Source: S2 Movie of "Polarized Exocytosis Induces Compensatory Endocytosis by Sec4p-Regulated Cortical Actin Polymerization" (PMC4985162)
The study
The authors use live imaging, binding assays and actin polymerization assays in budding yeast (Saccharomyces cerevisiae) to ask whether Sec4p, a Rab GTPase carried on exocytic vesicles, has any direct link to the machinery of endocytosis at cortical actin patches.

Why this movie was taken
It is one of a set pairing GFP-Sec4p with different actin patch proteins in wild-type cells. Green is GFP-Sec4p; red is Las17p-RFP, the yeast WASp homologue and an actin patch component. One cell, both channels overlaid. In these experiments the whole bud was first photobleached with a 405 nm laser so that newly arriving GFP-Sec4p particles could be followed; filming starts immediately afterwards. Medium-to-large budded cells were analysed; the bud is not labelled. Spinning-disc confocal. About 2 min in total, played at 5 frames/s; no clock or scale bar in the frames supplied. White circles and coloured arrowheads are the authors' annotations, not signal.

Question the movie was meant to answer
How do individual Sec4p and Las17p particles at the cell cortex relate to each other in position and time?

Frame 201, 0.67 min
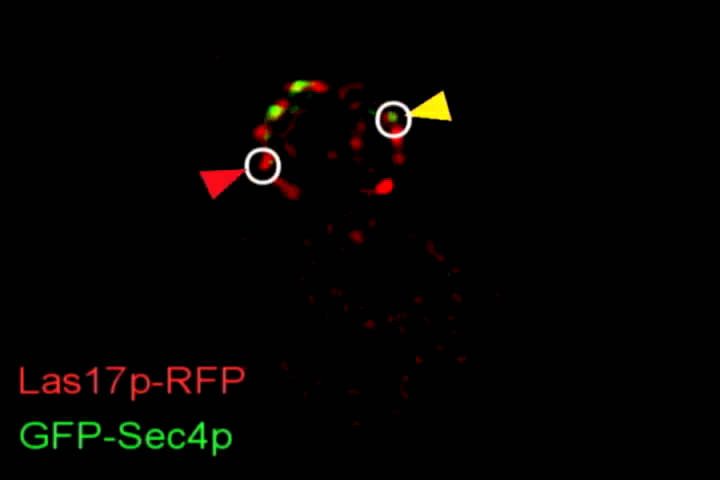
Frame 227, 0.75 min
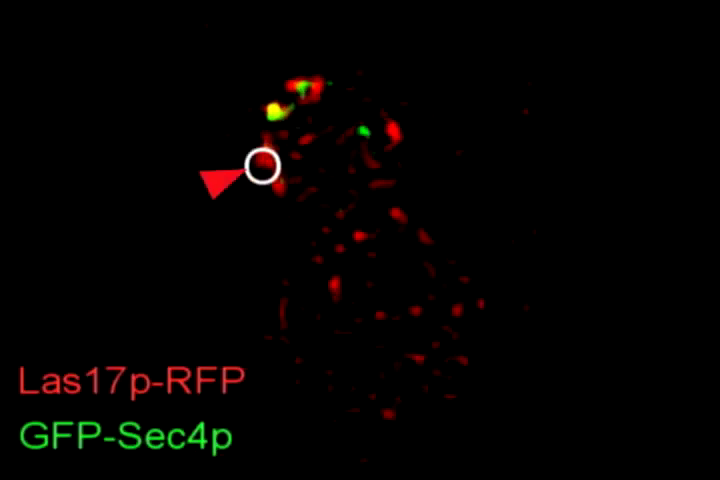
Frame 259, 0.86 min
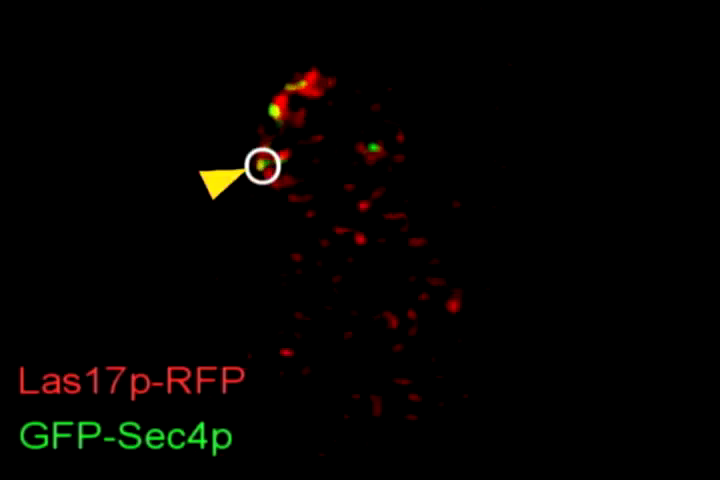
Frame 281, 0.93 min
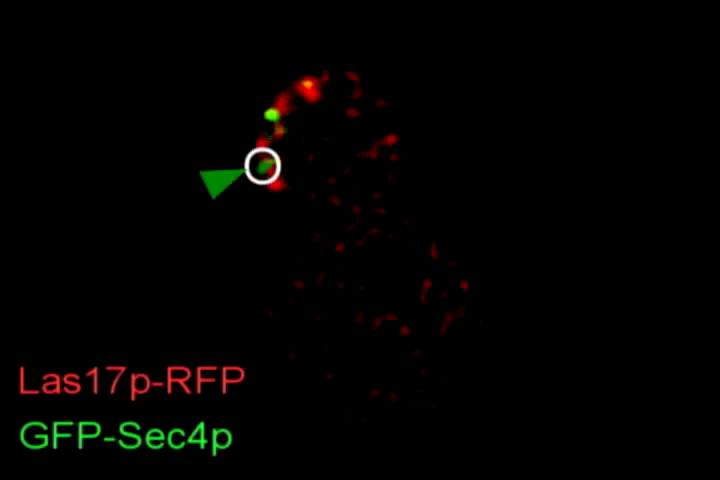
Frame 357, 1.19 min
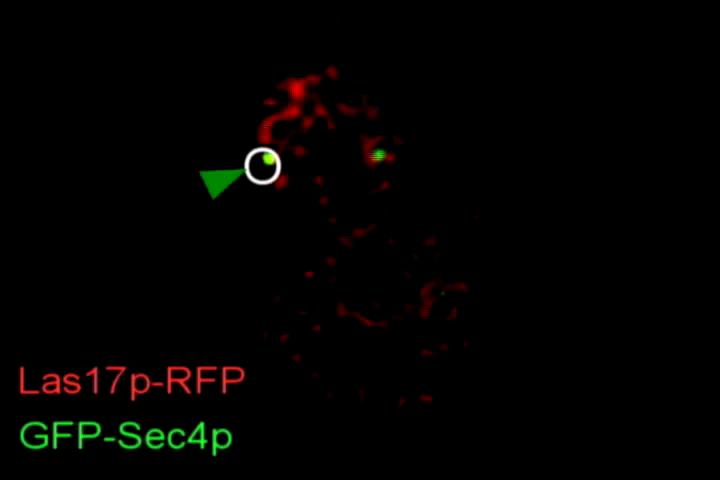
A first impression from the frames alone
One fixed Sec4p focus appears before strong Las17p overlap, which then rises, falls and rises again, the reverse of the highlighted order. At 0.63-0.67 min this focus is mainly Sec4p. Las17p overlaps it strongly at 0.74-0.80, lies mostly beside it at 0.86-0.93, and overlaps again at 0.97-1.03. At 1.08 Sec4p spreads into a curved two-lobed band, and by 1.14 it is lost while Las17p remains. So in one place Sec4p precedes strong Las17p, outlasts one Las17p episode and ends before the next. Inference: a lasting exocytic station could trigger repeated endocytic patches beside it, which would be local compensatory uptake. Crowded neighbouring patches could imitate this.

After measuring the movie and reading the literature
Long-lived vesicle-docking spot flickers with endocytic protein
In one yeast bud, one bright spot of the vesicle protein Sec4p lasted about 30 seconds while the endocytic protein Las17p brightened over it twice, but Sec4p itself pulsed twice in near step, and Las17p flickered in the same way at 16 of 43 sampled bud-edge points where Sec4p was nearly absent.

Three tests that the station reading needs could not be run: a marker of completed uptake in this cell, unsaturated fast imaging of the focus, and new patch starts near Sec4p against crowding-matched points. The evidence is one focus with two Las17p episodes in one cell.

The pixels are largely as described. In a small disc following the focus, Las17p goes from 73 (0.61 min) to 243 (0.73), 68 (0.91), 188 (1.01) and down again, while Sec4p stays bright until it forms a two-lobed band and disappears by about 1.13 min. Whole-image dimming does not explain the dip.

The reading is not supported. Las17p does not arrive at an empty site: dim signal covers the spot from about 0.5 min, and a Las17p maximum sits 7-8 pixels away when Sec4p appears. Sec4p is not steady: behind display saturation its summed signal has two maxima, at about 0.76 and 1.00 min, each about a second after a Las17p maximum. Between episodes the nearest Las17p maximum shifts away along the cortex and returns. A detector that finds this focus also finds Las17p rise-fall-rise at 25 of 43 cortical points, 16 of 43 of them with almost no Sec4p. That null is not matched for crowding.

Some measurements go the other way. Sec4p's first rise leads the strong Las17p rise by about 5 s. The two proteins co-vary at the focus (r = 0.70 with Sec4p 1.2 s later), which independent neighbours would not predict; joint movement through the focal plane could do this. Las17p also cycled with Sec4p high at two adjacent points near the tip.

The likeliest account is a vesicle-docking hot spot in a crowded row of Las17p patches. High-speed imaging of yeast shows vesicles tethering for about 5 s, and successive or simultaneous vesicles at one unresolvable place look like a single long-lived Sec4p spot at slow frame rates. Two pulses and late-joining strands fit. Several vesicles and separate patches are inferred, not seen.

The source paper already proposes local Sec4p-driven compensatory endocytosis. Its Fig 1 kymographs include extra Las17p beside lasting Sec4p, and two Sec4p bouts at a Sla1p site. Of three other movies opened, none carries Las17p and none clearly shows two cycles. What is left is a single paired double pulse, too little to support a new mechanism.

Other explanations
1. Lasting exocytic station that triggers repeated endocytic patches (first reader). About 8%. For: Sec4p leads the first strong Las17p rise by about 5 s; two rises under one visible focus; paired pulses. Against: Las17p was already there at low level and adjacent; in the second rise Las17p is level with or about 1 s ahead of Sec4p; no marker of completed uptake; Las17p flickers without Sec4p at 16 of 43 points.

2. One Las17p patch and one Sec4p cluster moving together out of and back into the optical section. About 20%. For: the two signals co-vary and both shift by about 4-6 px. Against: the Sec4p core stays near saturation while Las17p drops about 70%, although saturation could hide a Sec4p drop; mother-cell signal does not co-vary.

3. Saturation, chroma subsampling or codec blending as the whole cause of the overlap. About 7%. For: saturation, combing and coarse chroma. Against: Las17p maxima resolve apart from Sec4p, and a bright circled Sec4p spot at frame 301 carries little red.

The paper's usual order (Las17p then Sec4p) is compatible with the best explanation rather than a separate rival.

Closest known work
PMC9671497 (opened in passages) is nearest for the focus: GFP-Sec4 vesicles tether sequentially or together at hot spots and look long-lived at slow frame rates. Same: long, pulsing Sec4p focus. Differs: no Las17p imaging in the passages read.

PMC4985162 (source, opened): same movie; local Sec4p-driven compensatory endocytosis and invariant Las17p-then-Sec4p order. Differs: no repeated cycle discussed in the passages read.

PMC13200705 (opened in passages): exocytosis-delivered Snc2 recruits the endocytic initiator Yap1802, linking polarized exocytosis and endocytosis. Differs: polarity level, not one focus.

PMC4833314 (not opened; abstract only): fission yeast tracking of exocytic and endocytic events at cytokinesis.

Left as new: only that two Las17p episodes coincide with two Sec4p pulses at one focus, n = 1.

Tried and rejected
Global dimming as cause of the Las17p dip: rejected, r = 0.09 with mother-cell red. Repeated or blended frames as the cause: they cut the number of independent images, but the rise-fall-rise spans several distinct images. Sec4p at a Las17p-free site: rejected, dim Las17p at and beside it from at least frame 149. Sec4p leading only the strong Las17p rise: kept, about 5 s for the first episode. Steady Sec4p station: rejected, two Sec4p maxima. Las17p flicker special to Sec4p foci: rejected, 16 of 43 Sec4p-poor cortex points show it, with an unmatched null.

